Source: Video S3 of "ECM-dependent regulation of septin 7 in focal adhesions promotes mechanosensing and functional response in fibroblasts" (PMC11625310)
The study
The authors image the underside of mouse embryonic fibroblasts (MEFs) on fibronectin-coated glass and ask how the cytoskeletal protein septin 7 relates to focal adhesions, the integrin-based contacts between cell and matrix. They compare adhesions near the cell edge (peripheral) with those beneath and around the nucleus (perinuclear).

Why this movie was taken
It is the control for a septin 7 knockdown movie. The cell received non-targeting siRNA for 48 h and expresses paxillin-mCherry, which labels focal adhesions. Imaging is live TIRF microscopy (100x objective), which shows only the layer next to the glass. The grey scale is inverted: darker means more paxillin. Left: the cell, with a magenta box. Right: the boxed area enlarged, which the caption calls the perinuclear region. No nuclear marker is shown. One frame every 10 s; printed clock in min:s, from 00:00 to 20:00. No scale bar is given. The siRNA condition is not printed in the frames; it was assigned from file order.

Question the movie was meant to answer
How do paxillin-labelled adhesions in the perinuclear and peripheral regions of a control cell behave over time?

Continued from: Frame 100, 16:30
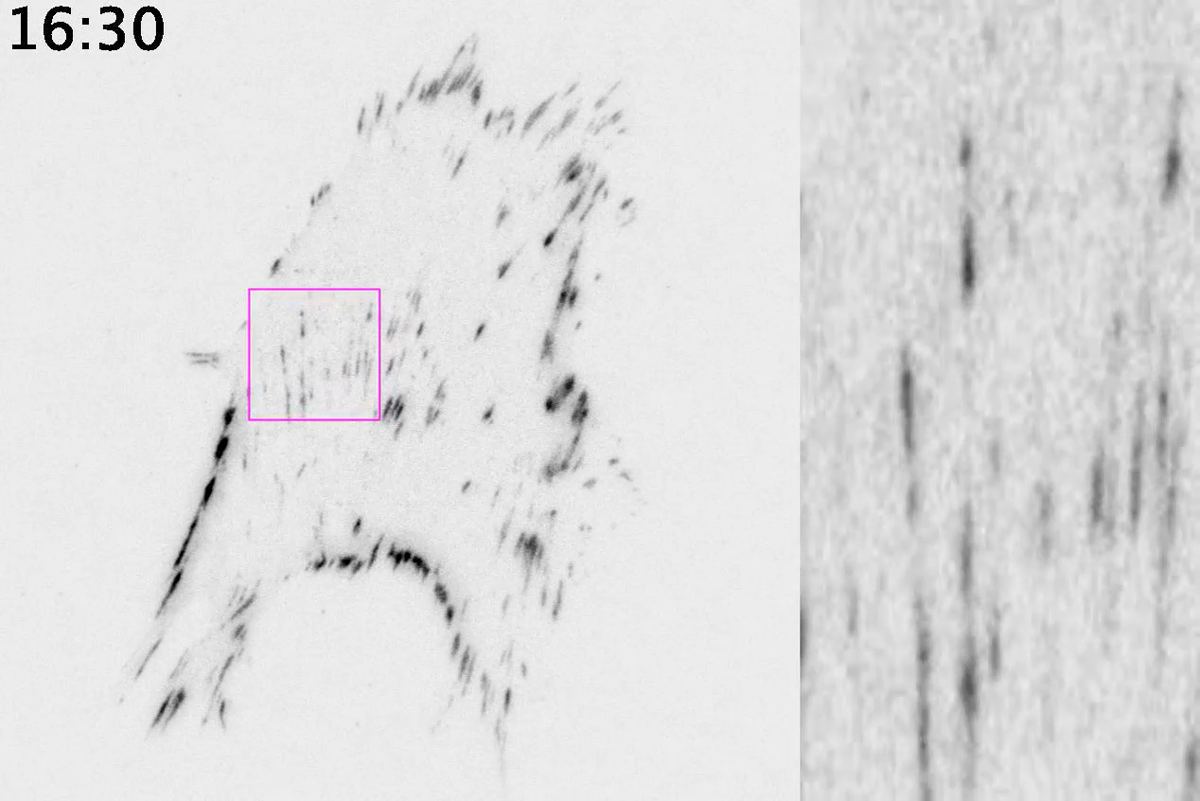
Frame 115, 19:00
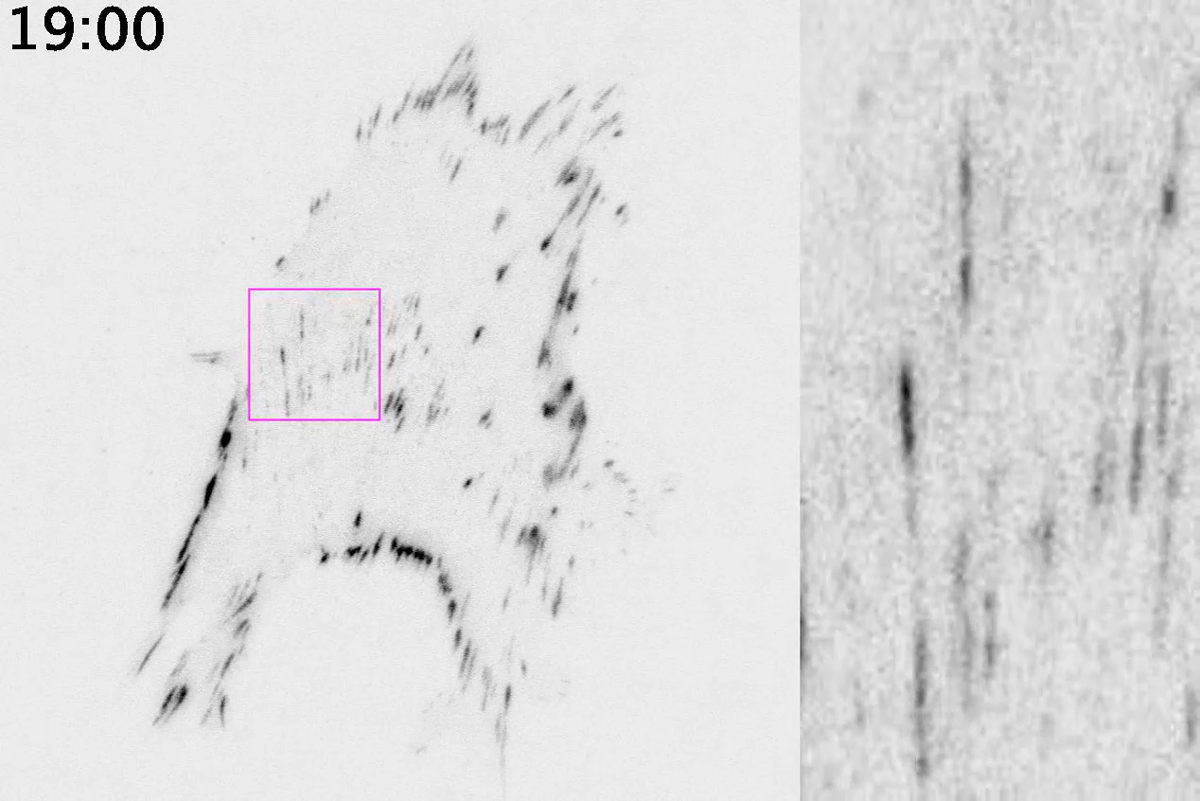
The fibroblast completes most of the dismantling along the central line, while the cell-wide loss of paxillin levels off. The partner's paxillin-rich core, still clear at about 17:20, disperses over the next minute or so, and the central adhesion remains only a faint trace. The two adhesions therefore never visibly fuse; both lose paxillin faster than they gain it. The opposing streaks also pale while shifting slightly toward the convex margin.

Loss is not universal. The long streak beside the central adhesion becomes denser and more compact as it creeps toward the concave margin, so its earlier thinning was not the start of full disassembly. Its paxillin builds up behind the leading tip, perhaps where load is highest. The compact adhesion nearer the convex margin, on the central line, persists as two linked spots that creep the same way with modest loss. From about 18:30 a faint patch reappears between the long streak and the opposing group.

At the edge, the small paxillin dots beyond the far flank multiply and spread farther out, probably nascent adhesions under a new protrusion, and fainter ones appear near the adjoining corner. The crest's point broadens with paxillin streaks. The concave margin keeps retracting, further than the long streak moves; its surviving middle and far parts stay dense, but its near end is now reduced to an isolated remnant.

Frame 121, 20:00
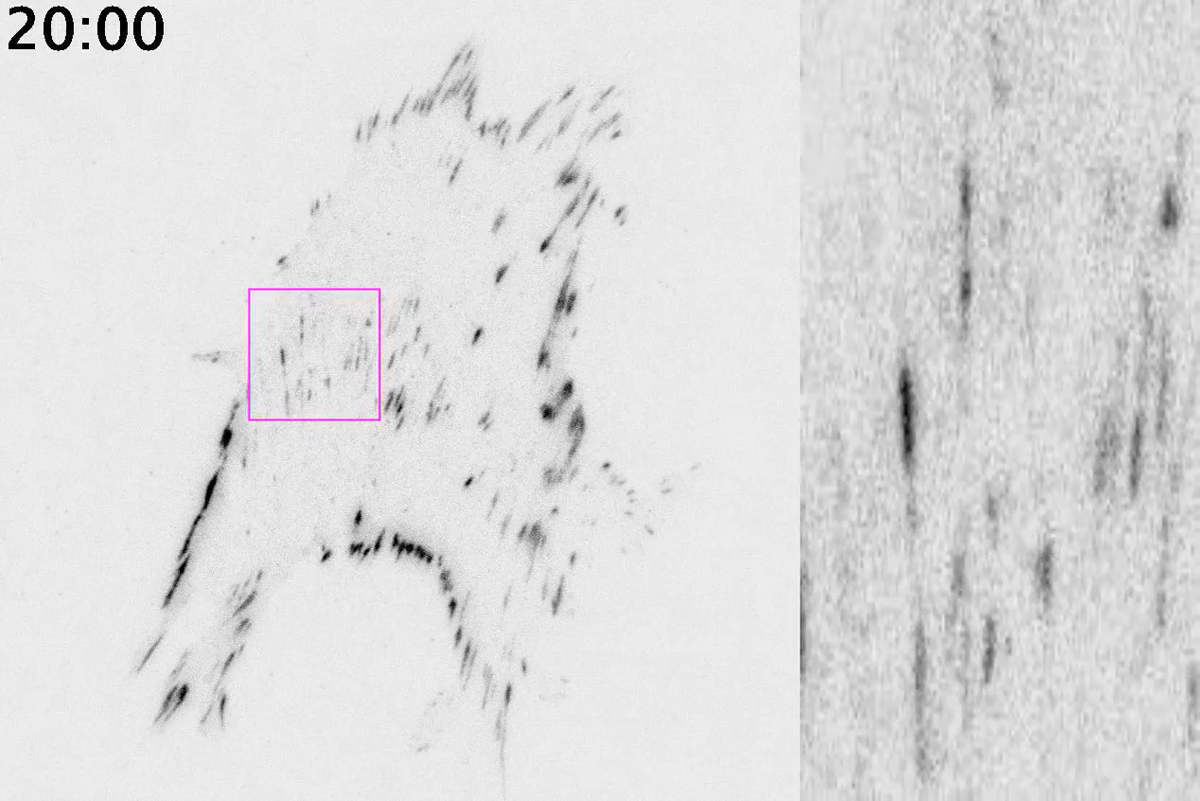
The fibroblast ends with its perinuclear grip weakened but still turning over. In the box, the faint, diffuse paxillin patch between the long streak and the opposing group becomes denser from about 19:10 to 19:30, then holds, and over the last minute it moves toward the concave margin faster than any neighbour. It is probably a small adhesion regaining paxillin while still poorly anchored, so loss is not the only process here, although too little time remains to see whether it matures. The long streak stays dense and almost stationary, supporting its stabilisation, while the opposing streaks remain pale and barely move.

Peripheral adhesions are not fixed either. New paxillin dots lie farther out along the far flank, consistent with continued protrusion, while the side protrusion's tip streaks fade. The shortened concave row, with its separate remnant at the near end, changes little in this last minute.

Over 20 minutes, perinuclear adhesions moved inward and many dismantled; the crest, the far flank and part of the concave row then lost much of their paxillin too, while the near flank held. Whether septin 7 shapes these differences requires the knockdown.

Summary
This fibroblast holds fibronectin through integrins linked to contractile actin, and paxillin-mCherry reports how each adhesion plaque gains, loses or moves material. At 00:00, thin parallel perinuclear streaks coexist with dense adhesions along the margins. Through about 10:00 the boxed adhesions converge: the central adhesion creeps toward the concave margin while the opposing group moves toward the convex one, probably under actomyosin tension (actin is unlabelled). The edge tightens too: the concave margin moves inward throughout, by 20:00 roughly one and a half to two times as far as the central adhesion.

Paxillin is lost in stages. The box and the large clusters beside it decline first and are down to about half by 11:30, when the crest and most of the concave row are little changed. From about 12:30 to 16:30 the crest, concave row and far flank fall together, then all level off. The partner's core disperses after 17:20, yet one long streak stays dense to 20:00. The near flank's dense row gains paxillin until about 07:30 and ends near its starting level. A side protrusion extends by 11:30 and later fades, the crest forms a point while the edge beside it retreats, and new dots spread beyond the far flank from about 14:00.

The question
The movie answers partly. In this control cell, perinuclear adhesions are dynamic: they move in opposite directions, and their region loses about four fifths of its paxillin signal, though some adhesions persist and a faint one strengthens at the end. Peripheral adhesions do not behave as one class. The far flank loses about 70%, the crest about 60% and the concave row about half, mostly from its near end, while the near flank loses little overall. The clearest difference is timing: perinuclear loss starts earlier. The densest adhesions are clipped at full darkness, so their losses are underestimated. Bleaching may contribute, but it cannot explain the late, abrupt onset at the edge, and the diffuse paxillin signal stays level. One cell, without a nuclear marker or measured lifetimes, cannot give typical rates, and septin 7's role needs the knockdown.

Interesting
1. Adhesions lying end to end converge, then both lose paxillin without visibly merging. A shared stress fibre may couple their fates, but adhesions elsewhere fade in the same period, which weakens that guess. Image actin alongside paxillin and sever the fibre by laser. Photoconverting a spot of paxillin would separate sliding from treadmilling.

2. The long streak survives while its neighbours fade, and becomes denser and more compact between 16:30 and 20:00. It may bear more load or use different integrins. Its persistence is clear; the cause is unknown. Compare vinculin tension sensors, paxillin exchange by FRAP, and α5 and αv integrin staining in persistent and fading adhesions.

3. Separate parts of the edge lose paxillin together from about 12:30 while the concave margin keeps retracting, but the near flank is largely spared. A cell-wide signal that weakens adhesion under maintained tension is a guess; a change in the TIRF field is less likely but not excluded. Image a membrane marker in the same TIRF field as a reference, with traction force or myosin II, and track single plaques along the edge.

